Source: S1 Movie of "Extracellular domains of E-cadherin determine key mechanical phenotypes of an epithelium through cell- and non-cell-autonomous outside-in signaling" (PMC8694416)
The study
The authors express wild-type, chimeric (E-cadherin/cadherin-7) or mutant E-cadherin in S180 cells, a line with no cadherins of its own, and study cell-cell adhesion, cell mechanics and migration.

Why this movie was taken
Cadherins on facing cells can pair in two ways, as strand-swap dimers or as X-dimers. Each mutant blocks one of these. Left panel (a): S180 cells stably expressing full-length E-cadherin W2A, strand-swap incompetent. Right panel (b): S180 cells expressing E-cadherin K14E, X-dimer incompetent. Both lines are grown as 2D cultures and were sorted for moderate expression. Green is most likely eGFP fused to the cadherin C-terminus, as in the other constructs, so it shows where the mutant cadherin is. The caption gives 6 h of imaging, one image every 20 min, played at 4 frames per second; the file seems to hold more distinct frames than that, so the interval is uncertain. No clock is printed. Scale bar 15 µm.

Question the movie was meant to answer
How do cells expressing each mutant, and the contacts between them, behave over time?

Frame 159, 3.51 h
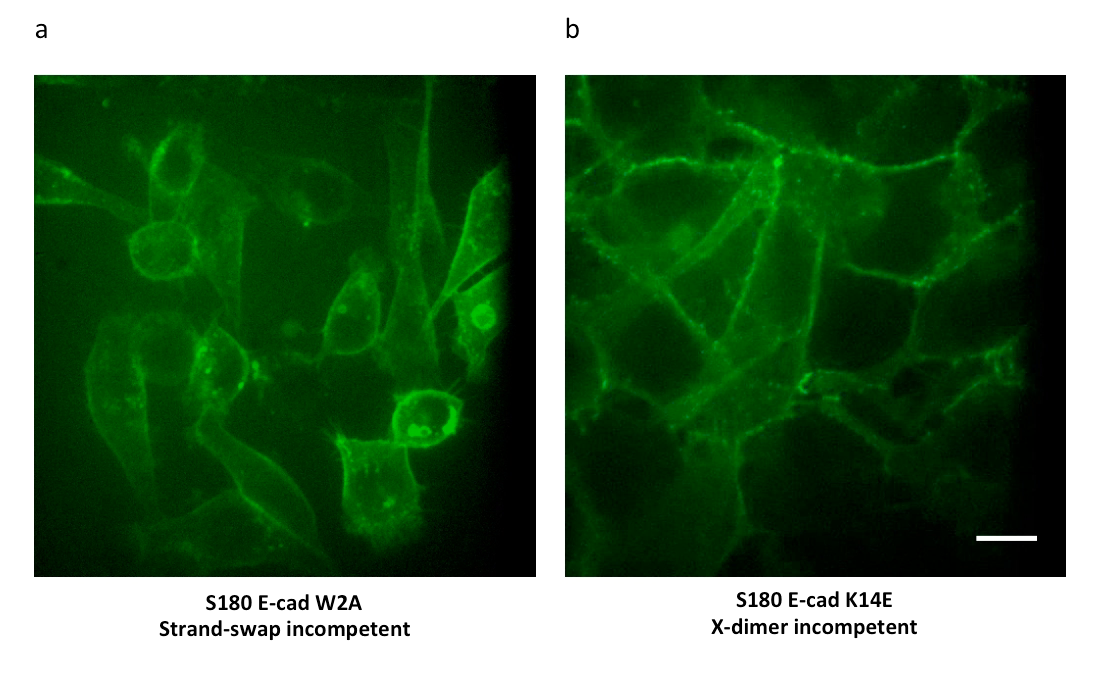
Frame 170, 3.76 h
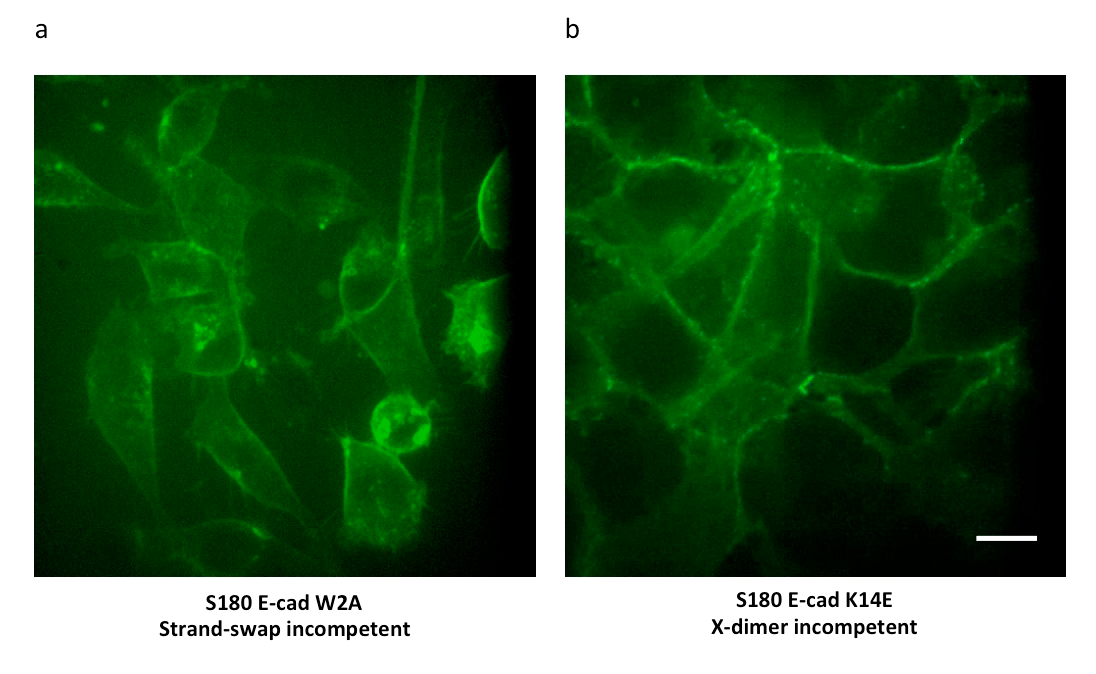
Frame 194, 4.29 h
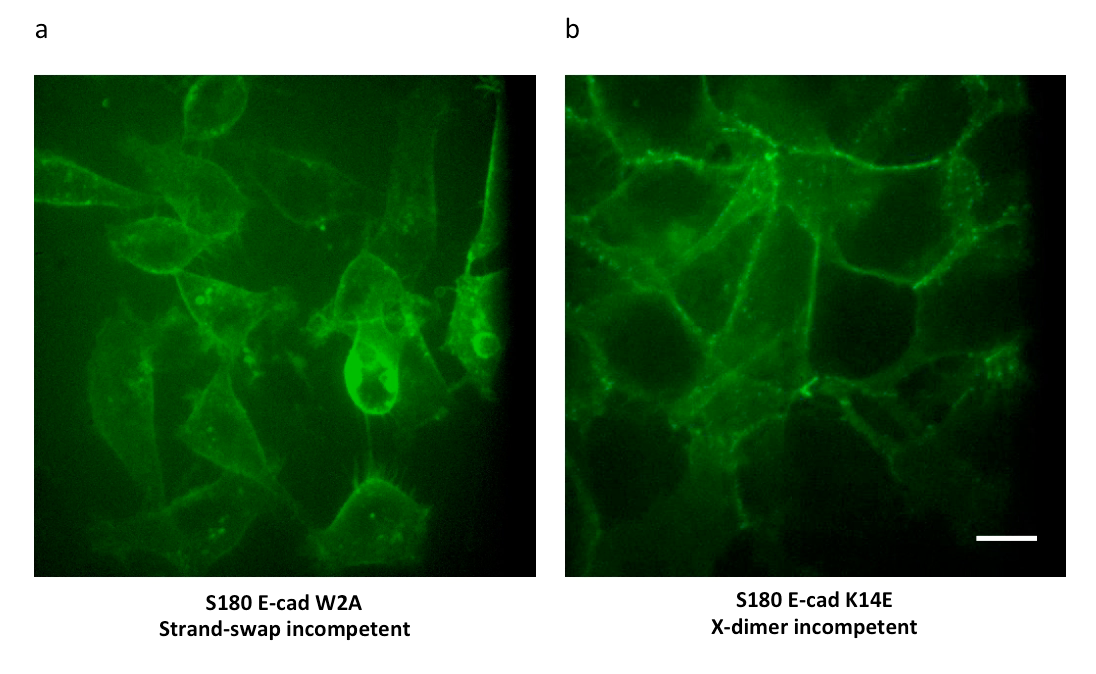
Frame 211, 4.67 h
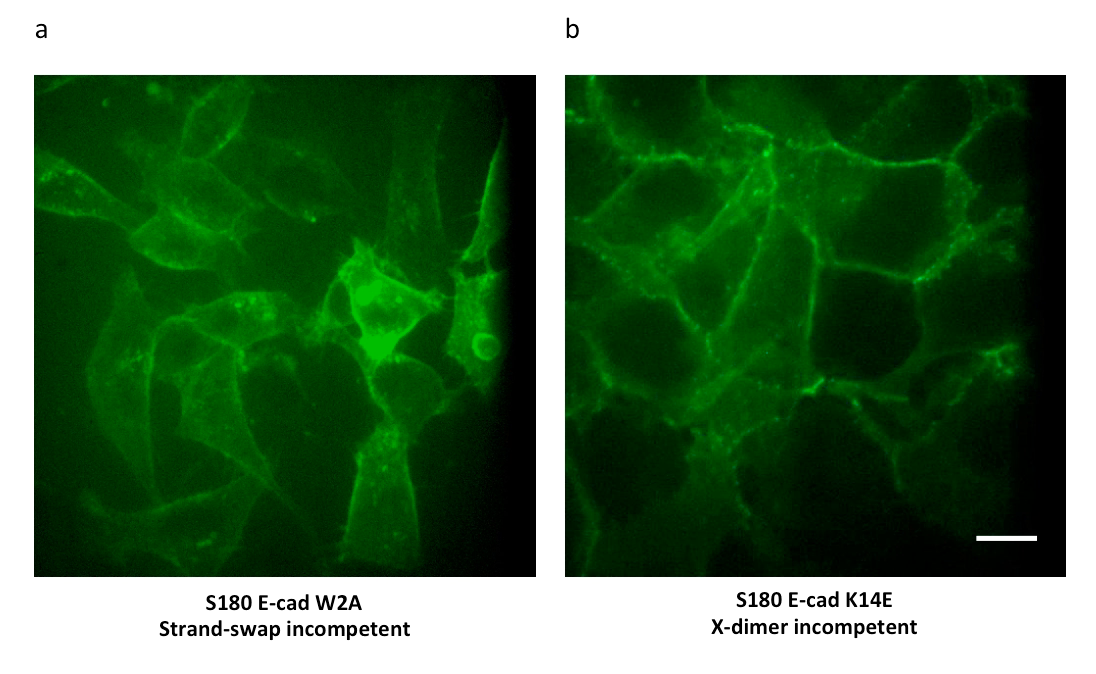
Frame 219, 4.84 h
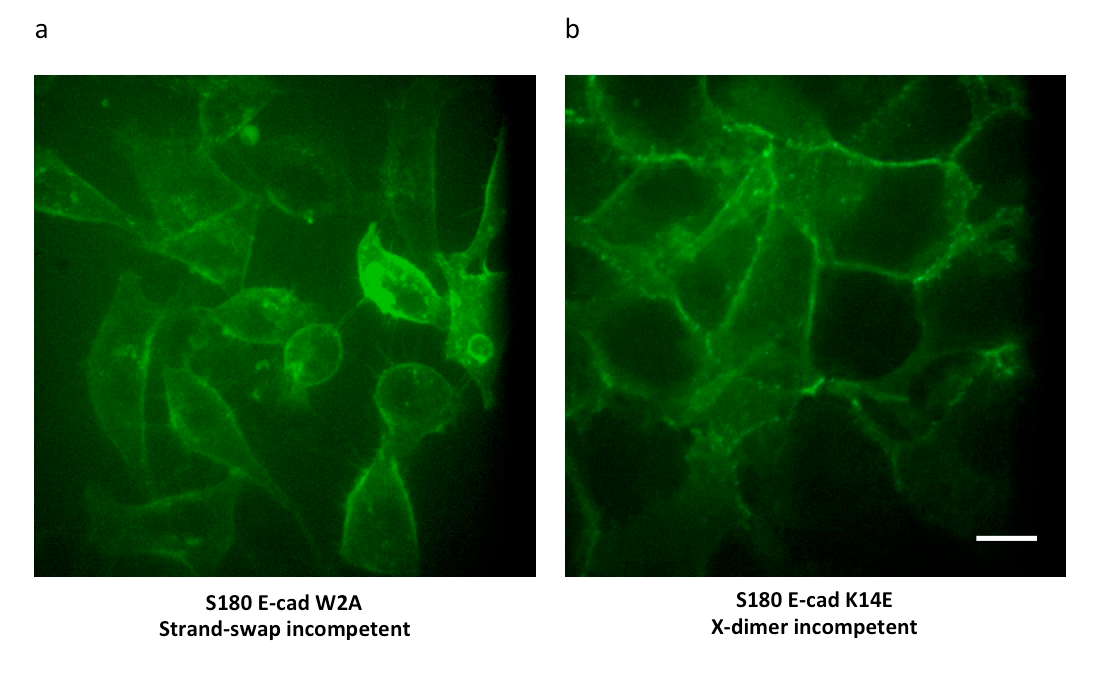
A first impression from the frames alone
A micrometre-scale cadherin-outlined ring persists inside one W2A cell. Seen: the edge cell holds a compact round body that is bright throughout at about 3.2-3.5 h. Later it is a sharp ring or oval with a darker centre. It is still present at 6.00 h although the cell changes from spiky to broad and angular. It is several micrometres across by the scale bar, much larger than ordinary endocytic vesicles. Known: macropinosomes and vacuoles can carry surface membrane proteins, and engulfed cell fragments are bounded by membrane. Inference: this is a long-lived vacuole, macropinosome or engulfed body with cadherin in its limiting membrane, and unpaired W2A cadherin may be taken up in bulk. A membrane pit or dorsal ruffle seen end-on is also possible. The notes list the rings but do not follow the change from filled to hollow, which could be maturation or a focus change.

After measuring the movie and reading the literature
A lasting membrane-ringed body inside a cadherin-mutant cell
A round body about 5 to 7 micrometres wide, outlined by fluorescent cadherin, stays with one mutant cell for about three hours; one similar body appears in a cell with normal E-cadherin in the paper's own figure, so nothing ties it to the mutation, and what it is (swallowed cell fragment, vacuole or surface body) was not tested.

The tests that would say what this body is (depth, fluid tracer, lysosome marker, two-colour mixing, matched counts) cannot be run on these files. What follows is what can be seen.

Sarcoma cells carrying strand-swap-incompetent E-cadherin (W2A) wander as loose individuals. One, at the right field edge, carries a round body outlined by the cadherin label. It is present in 11 of the last 12 of 24 acquisitions, a span of 2.9 h, or 3.7 h at the caption's interval. Measured in 9 of these, it is about 4.5-5 µm across early, where the dark edge makes the trace too small, and 5.6-7.2 µm late, when its outline is closed. It travels 17 µm with its cell. One neighbour shows a similar ring in the last 2 acquisitions. That makes 2 clear cells in one field.

The reported change from filled to hollow is not established. In raw pixels it does look filled at frames 140 and 153. After a rough correction for edge shading it looks hollow there, and frame 164 is hollow even uncorrected. Frame 176 alone is a clipped, filled patch, then the ring returns. Formation was not filmed.

What is it? Its interior is brighter than the cell body in 6 of 9 acquisitions and slightly darker in 3, which does not decide between contents and empty fluid. Macropinosomes usually shrink early (PMC6304743) and no shrinkage was measured. It is too small for a nucleus or a whole swallowed cell. The best clue is Fig 1d, where 1 fixed wild-type E-cadherin cell holds a body of about 5-6 µm with cadherin at its rim and catenins inside. Catenin suggests cytoplasm, hence a swallowed fragment, if the two are the same kind. I put that at 42%, a vacuole at 30%, a surface body at 20%.

The same figure argues against a W2A effect. No clear ring is visible in nine frames of the single K14E field or in S5, but mutant expression is not reported and my blind ring count, which scored K14E higher (32 against 17), could not tell rings from junctions.

The text passages found do not mention such bodies. The nearest work opened shows E-cadherin on phagocytic cups and new phagosomes in zebrafish (PMC13522565). What remains is one long-lived example of unknown nature.

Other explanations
1. Vacuole or macropinosome with surface cadherin (~30%). For: sharp rim; plasma-membrane protein expected; interior slightly darker than the cell body in 3 of 9 acquisitions. Against: macropinosomes normally shrink early (PMC6304743) and no shrinkage was measured; mottled interior. A vacuole that does not shrink fits.
2. Fragment or bleb lying on the cell, or an open surface pit (~20%). For: one 2D plane, apparently widefield; rounded bodies elsewhere in the field. Against: follows the cell for 17 µm. A brief dorsal ruffle is unlikely on duration (established knowledge). Not excluded without depth.
3. Nuclear envelope (<5%). Against: dark nuclei in S5 are roughly 15 µm or more by eye. No nuclear dye.
4. Whole-cell entosis (<5%). Against: rounded W2A cells are about 15 µm across.
5. Shading, focus and saturation explain the filled-to-hollow impression (~75%, that part only). For: checks. Against: raw f140 and f153 do look filled, and the correction was rough and judged by eye.
6. W2A-specific bulk uptake (~5%). For: clear rings in 2 W2A cells, none in the single K14E field. Against: 1 similar body in a wild-type E-cad cell; one field per line, no matched count.

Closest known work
Nearest: PMC13522565 (opened): zebrafish epithelial cells engulf apoptotic targets; E-cadherin-YFP marks phagocytic cups and is transiently enriched on new phagosomes; α-, β- and p120-catenin are recruited to the phagocytic synapse. Same: cadherin on a large engulfment membrane. Differs: in vivo, wild-type cadherin, transient label, known target. Left as new: only that a cadherin-outlined body of unknown kind can last about 3 h in 1 cultured W2A cell.
PMC3946293 (opened): VE-cadherin trans-endocytosis brings cadherin, catenins and cytosolic material from a neighbour. Differs: endothelial; large long-lived rings not in the passages read.
PMC6304743 (opened): macropinosomes shrink and concentrate; no shrinkage measured here.
PMC11779849 (opened): trapping P-cadherin as an X-dimer with an antibody triggers endocytosis; W2A is trapped in the X-dimer form. Possible mechanism only; micrometre rings not in the passages read.
PMC3847041 (opened): N-cadherin W2A in L cells reaches the plasma membrane; no rings in the passages read.
PMC4648412, PMC5505699 (not opened): entosis. PMC1444913 (not opened): junction internalisation after calcium depletion.

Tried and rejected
1. Free ellipse fit: hit its size bound in many frames; replaced by radial peak tracing, which itself underestimates rings at the dark edge and failed at f153.
2. Blind ring detector: top W2A hits included the known rings, but K14E gave 32 hits above threshold against 17 in W2A. Taken at face value this goes against a W2A excess; I think the K14E hits are junction outlines and corners, judged only from their positions, not checked one by one. No frequency claim is made.
3. Filled-to-hollow maturation: not established; raw f140 and f153 support it, f164 and the shading-corrected view do not.
4. First scale-bar reading picked up the panel edge; corrected to 61 px.
5. K14E dark round hole at f109-f156: no bright rim, not counted.
6. Continuity of the upper cell's ring from f1 to f272: not testable, cell largely cut off in f176-f236.
7. My earlier statement that the interior is never darker than the cell body: wrong in 3 of 9 acquisitions; withdrawn.

